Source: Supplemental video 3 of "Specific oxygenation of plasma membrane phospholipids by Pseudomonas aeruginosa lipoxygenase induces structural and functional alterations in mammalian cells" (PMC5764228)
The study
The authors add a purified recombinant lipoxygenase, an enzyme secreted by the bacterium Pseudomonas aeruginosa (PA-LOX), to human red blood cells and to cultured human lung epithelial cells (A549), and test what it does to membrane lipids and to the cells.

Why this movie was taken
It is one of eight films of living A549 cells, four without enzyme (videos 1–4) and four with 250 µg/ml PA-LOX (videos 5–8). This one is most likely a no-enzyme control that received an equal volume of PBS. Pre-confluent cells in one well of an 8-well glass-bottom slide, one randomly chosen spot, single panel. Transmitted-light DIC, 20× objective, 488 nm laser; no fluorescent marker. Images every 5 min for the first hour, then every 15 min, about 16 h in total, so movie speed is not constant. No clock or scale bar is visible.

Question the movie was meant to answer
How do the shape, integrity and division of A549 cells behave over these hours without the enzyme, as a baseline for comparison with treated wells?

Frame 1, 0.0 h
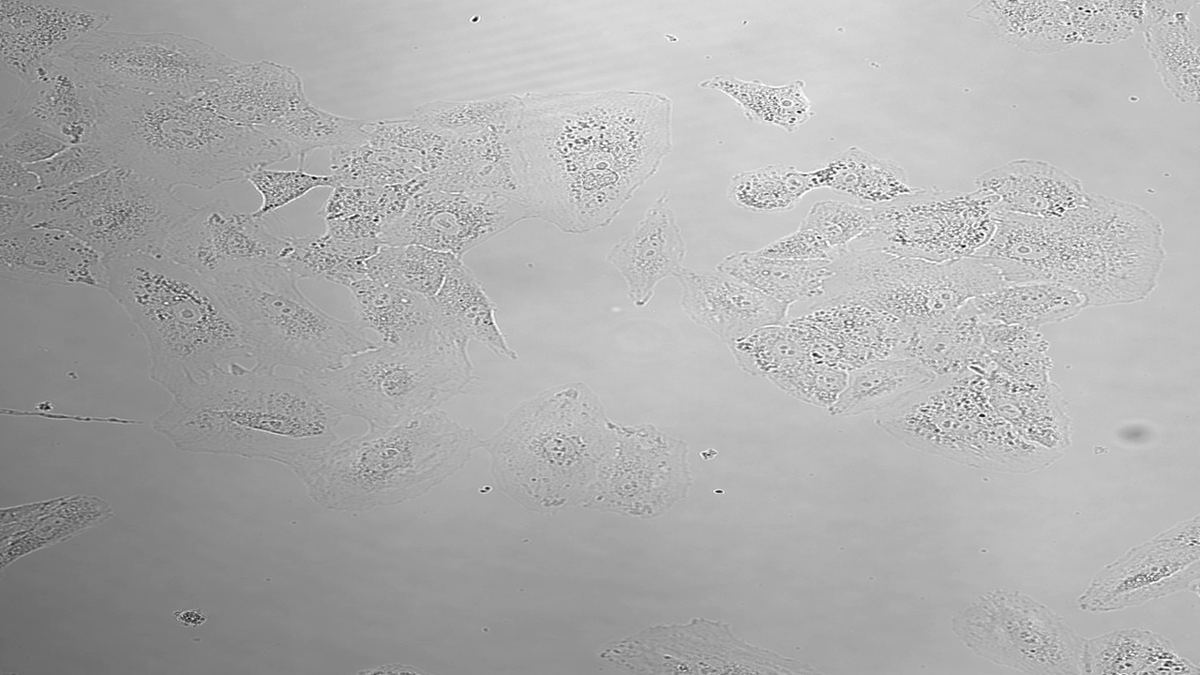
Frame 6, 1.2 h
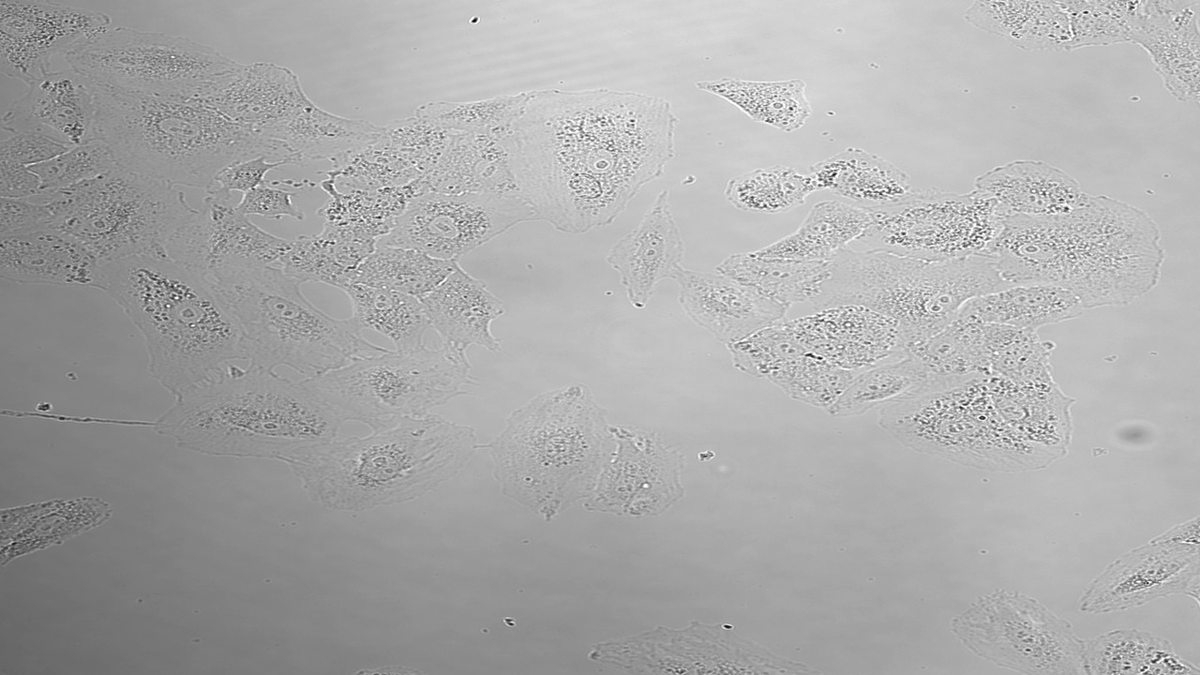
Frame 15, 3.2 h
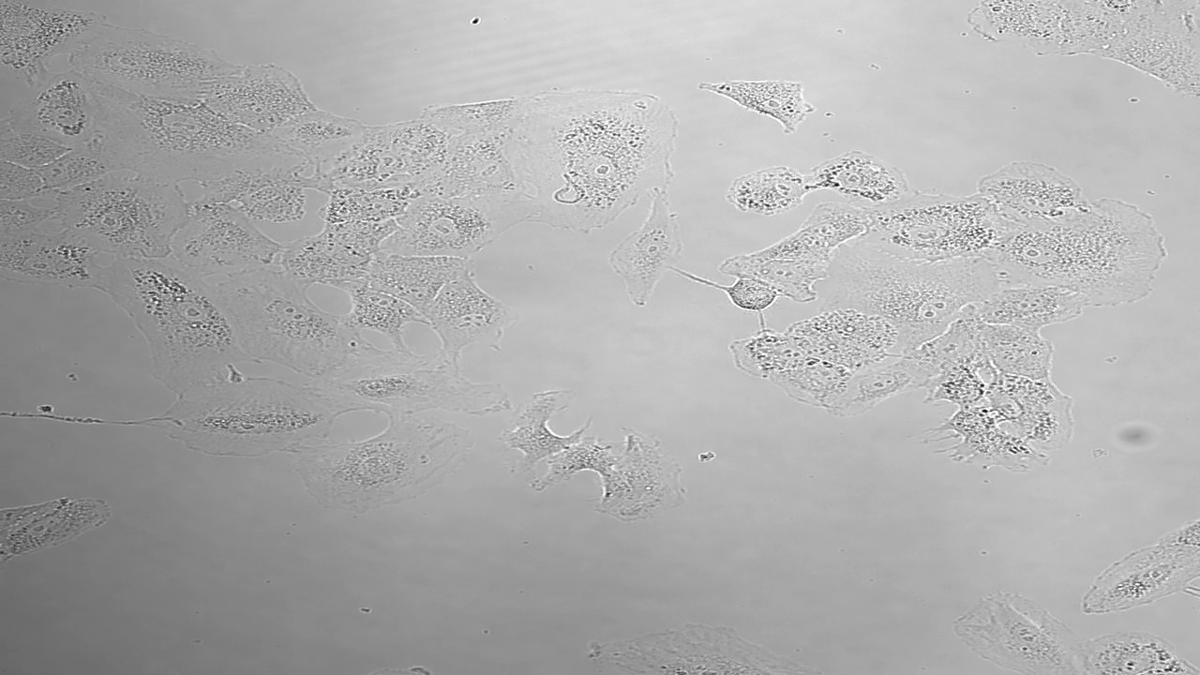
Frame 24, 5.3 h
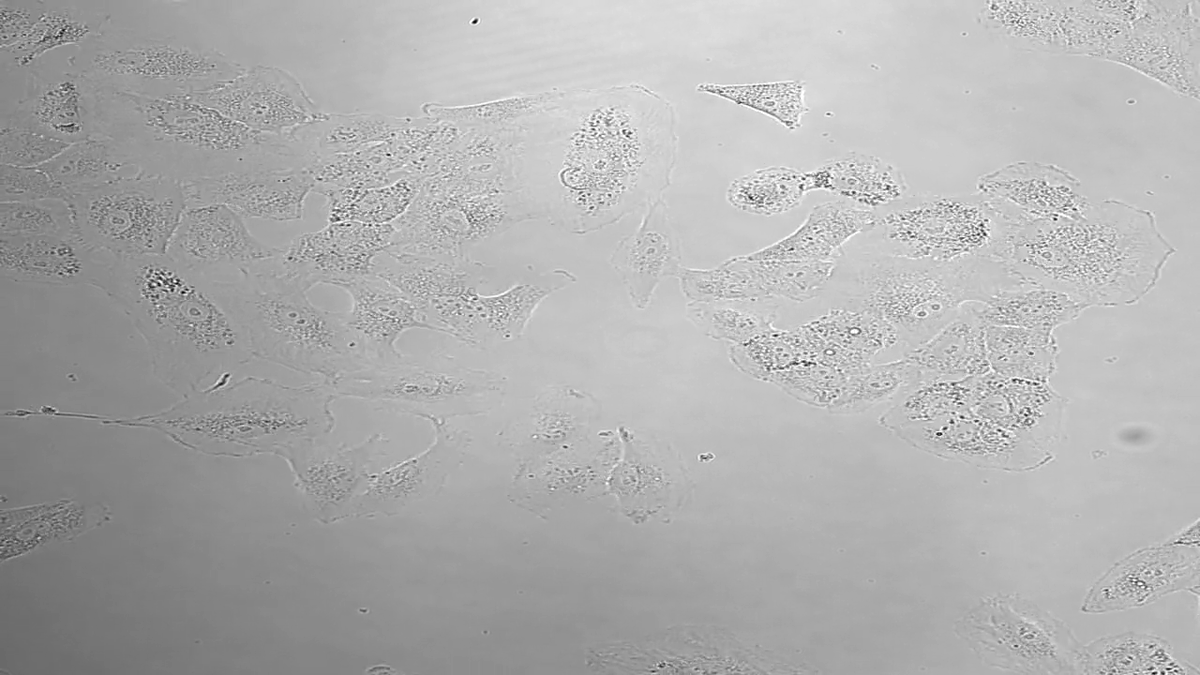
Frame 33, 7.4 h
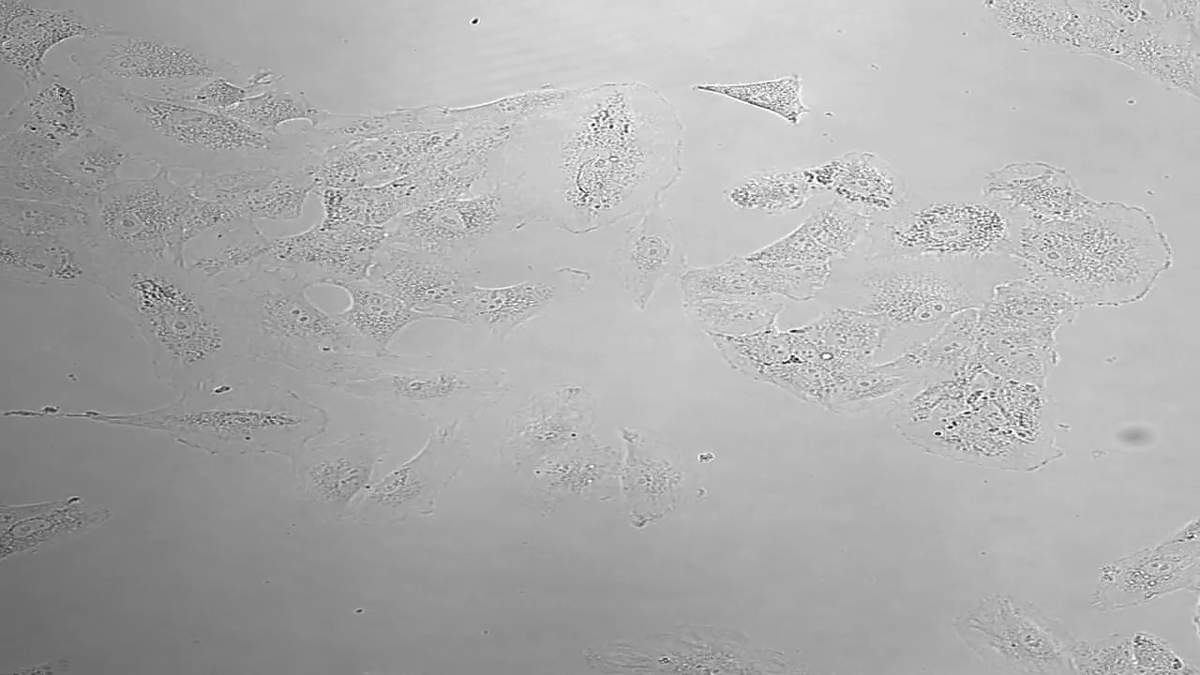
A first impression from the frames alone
A long curved filament or loop coils, uncoils and moves inside one living cell, and a similar loop later appears in only one daughter. Seen: at 0.0–1.6 h the cell holds a coiled, ring-like line about as wide as a nucleus, separate from the small round nucleolus-like body. At 2.1–2.6 h it opens into a hook with a free end. At 3.0–4.9 h it is a smooth C-shaped arc bulging out of the granule-rich zone into clear cytoplasm. At 5.3–7.7 h it is drawn back in as a longer, shallower arc beside the nucleus, and by 8.1–8.6 h it looks looped again. The mother rounds and divides (9.5–10.2 h), and a ring or arc then appears in the inner daughter from 10.4 h to the end, with none evident in the outer daughter. No other cell in the close-up shows one. Established: membrane ruffles and circular dorsal ruffles usually last minutes, and a primary cilium is shorter and normally resorbed before mitosis. Inference: a flexible, elastic rod that bends without breaking fits an internalised fibre, a filamentous microbe in a vacuole, or an unusually large cytoskeletal or enzyme filament. A stable membrane fold or vacuole rim seen edge-on also remains possible. If it is one object, the cell tolerates it through division and passes it to one daughter. The notes do not mention it, and an ingested fibre or contaminant would matter for a control well.

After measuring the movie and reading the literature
One long bendable thread carried by a dividing cell
One human lung cell in an untreated control dish carries a bendable thread about 50 micrometres long that coils and uncoils for hours; the cell divides, and afterwards a matching thread is seen in only one of its two daughters; it is most likely a stray fibre picked up from the medium.

What could not be tested comes first. Single-plane DIC cannot show whether this thread is inside the cell or on it, or what it is made of; its arrival was not filmed; and it cannot be followed through frames 43-45, about 45 minutes of division. Everything below concerns one thread in one cell.

The first reader was right that it is there. At full resolution a thin dark line with two free ends lies beside the nucleus of the large cell at the island's edge. It begins as a ring, opens into a hook at about 2 h, swings out as a C into clear cytoplasm, and is drawn back alongside the nucleus by 5-8 h.

The movie is a square field stretched to 16:9. After correction, length in the ten frames traceable end to end is 52.1 ± 1.6 µm while the shape changes completely. Outside those frames granules hide parts; arcs measure 25-54 µm, with one value of 58 µm above the range, so constancy is shown for about 2 h only. The ring encloses ordinary granules and the line later lies across the nucleus outline, against a vacuole rim or nuclear edge.

In the rounded cell (frame 42) the line is faint and to one side. From frame 46 a line of similar contrast is in the inner daughter, and none was seen in the outer one. One object passed to one daughter is an inference, about 90%.

Another well suggests an origin. In other6 three of three fibres noticed arrive during filming: one stays on glass, one about 22 µm long ends beside a nucleus, and a thicker one rides over a cell and goes with one daughter. They look thicker than ours, and are in a different well, so this is support by analogy. A stray fibre remains the best reading (about 75%); a microbe or a giant cell-made filament are each about 10%.

The authors printed the hook: Fig. 8A is a crop near frame 13, unmarked, and the passages and supplement text read do not mention it.

In kind this is known. Nanotube fibres are taken up, kept and passed to a daughter, and some near 20 µm jam cytokinesis; chrysotile behaves similarly; A549 cells gather nanowires near the nucleus. What is left is a longer, coiling thread in a cell that divided, one of one, where simple position could explain why division was not blocked. It is mainly a caution that a control well held debris, and does not bear on the enzyme result.

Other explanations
Filamentous microbe, inside or attached: about 10%. For: thin, flexible, uniform; the 57.9 µm value in frame 49 would fit slight growth. Against: later frames give 52.7 (frame 52) and 48.6 µm (frame 65); no branching or division seen; no overgrowth in the whole field. A dead or dormant filament is not excluded. No DNA stain.
Cell-made giant filament (cytoskeletal bundle, enzyme filament, very long cilium): about 10%. For: present from frame 1, moves with the cytoplasm. Against: about 50 µm long, strong DIC contrast, 1 cell only; objects arriving from outside exist in another well. That such filaments are usually shorter and invisible in DIC is background knowledge, not tested.
Membrane fold, ruffle, vacuole rim or nuclear outline: about 3%. Against: two free ends, constant length in frames 9-18, encloses granules, crosses the nucleus outline. The ring in frames 61-70 alone could still be confused with a nuclear edge.
Imaging or compression artefact: below 2%; the same hook is printed in Fig. 8A.
Separate question: two different objects before and after mitosis, about 10%, because of the 45 min gap.

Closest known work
Nearest: PMC4910772 (opened, passages), live imaging of carbon-nanotube fibres in human MDA-435 cells. Cells take them up within hours and keep them, and fibres 'migrated to either of the daughter cells'; about 5 µm fibres pass smoothly, some about 20 µm fibres stay in the contractile ring and block cytokinesis. Same: fibre retained and passed to a daughter. Left as new: one uncontrolled, flexible, about 50 µm thread that coils and uncoils, in a cell that divided.
PMC4891019 (opened, passages): chrysotile in RPE-1 and LC-HK2, time-lapse; about 20% of mitoses regress; a fibre in the bridge can go to one daughter. Same: one-daughter inheritance. Differs: added mineral fibres, trapped in the bridge.
PMC6588221 (opened, passages): A549 cells take up 1-5 µm GaP nanowires, mostly perinuclear, no effect on viability, proliferation or motility. Same cell line and position. Differs: ten times shorter; no inheritance in the passages read.
PMC4232767 (abstract opening only): cytoophidia, cell-made filaments, inherited by one daughter in fission yeast. Differs: organism and scale.

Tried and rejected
1) Nuclear outline or vacuole rim: rejected, since the line has free ends, encloses granules and crosses the nucleus outline. 2) Length in raw pixels: replaced after finding the 1.78-fold horizontal stretch; constancy in frames 9-18 survives. 3) Constant length over the whole movie: not shown; other frames give 24.7-57.9 µm. 4) Minimum bending radius: unstable at crossings (0.2-5.9 µm), not used. 5) Continuous tracking through frames 43-45: failed. 6) Dark line in other6 frames 42-50, first taken for a rod formed inside a cell: frames 26-30 show it arriving from outside. 7) Short rods in other8: origin unresolved, one may be a nucleolus, so not counted as clear repeats. 8) Drift check: weak, about half the samples usable. 9) Stiffness as the reason division succeeded: lowered to 0.1, as position alone would explain it. 10) Searches on nanowire inheritance and flexible-fibre coiling gave no closer match; that is weak evidence of absence.

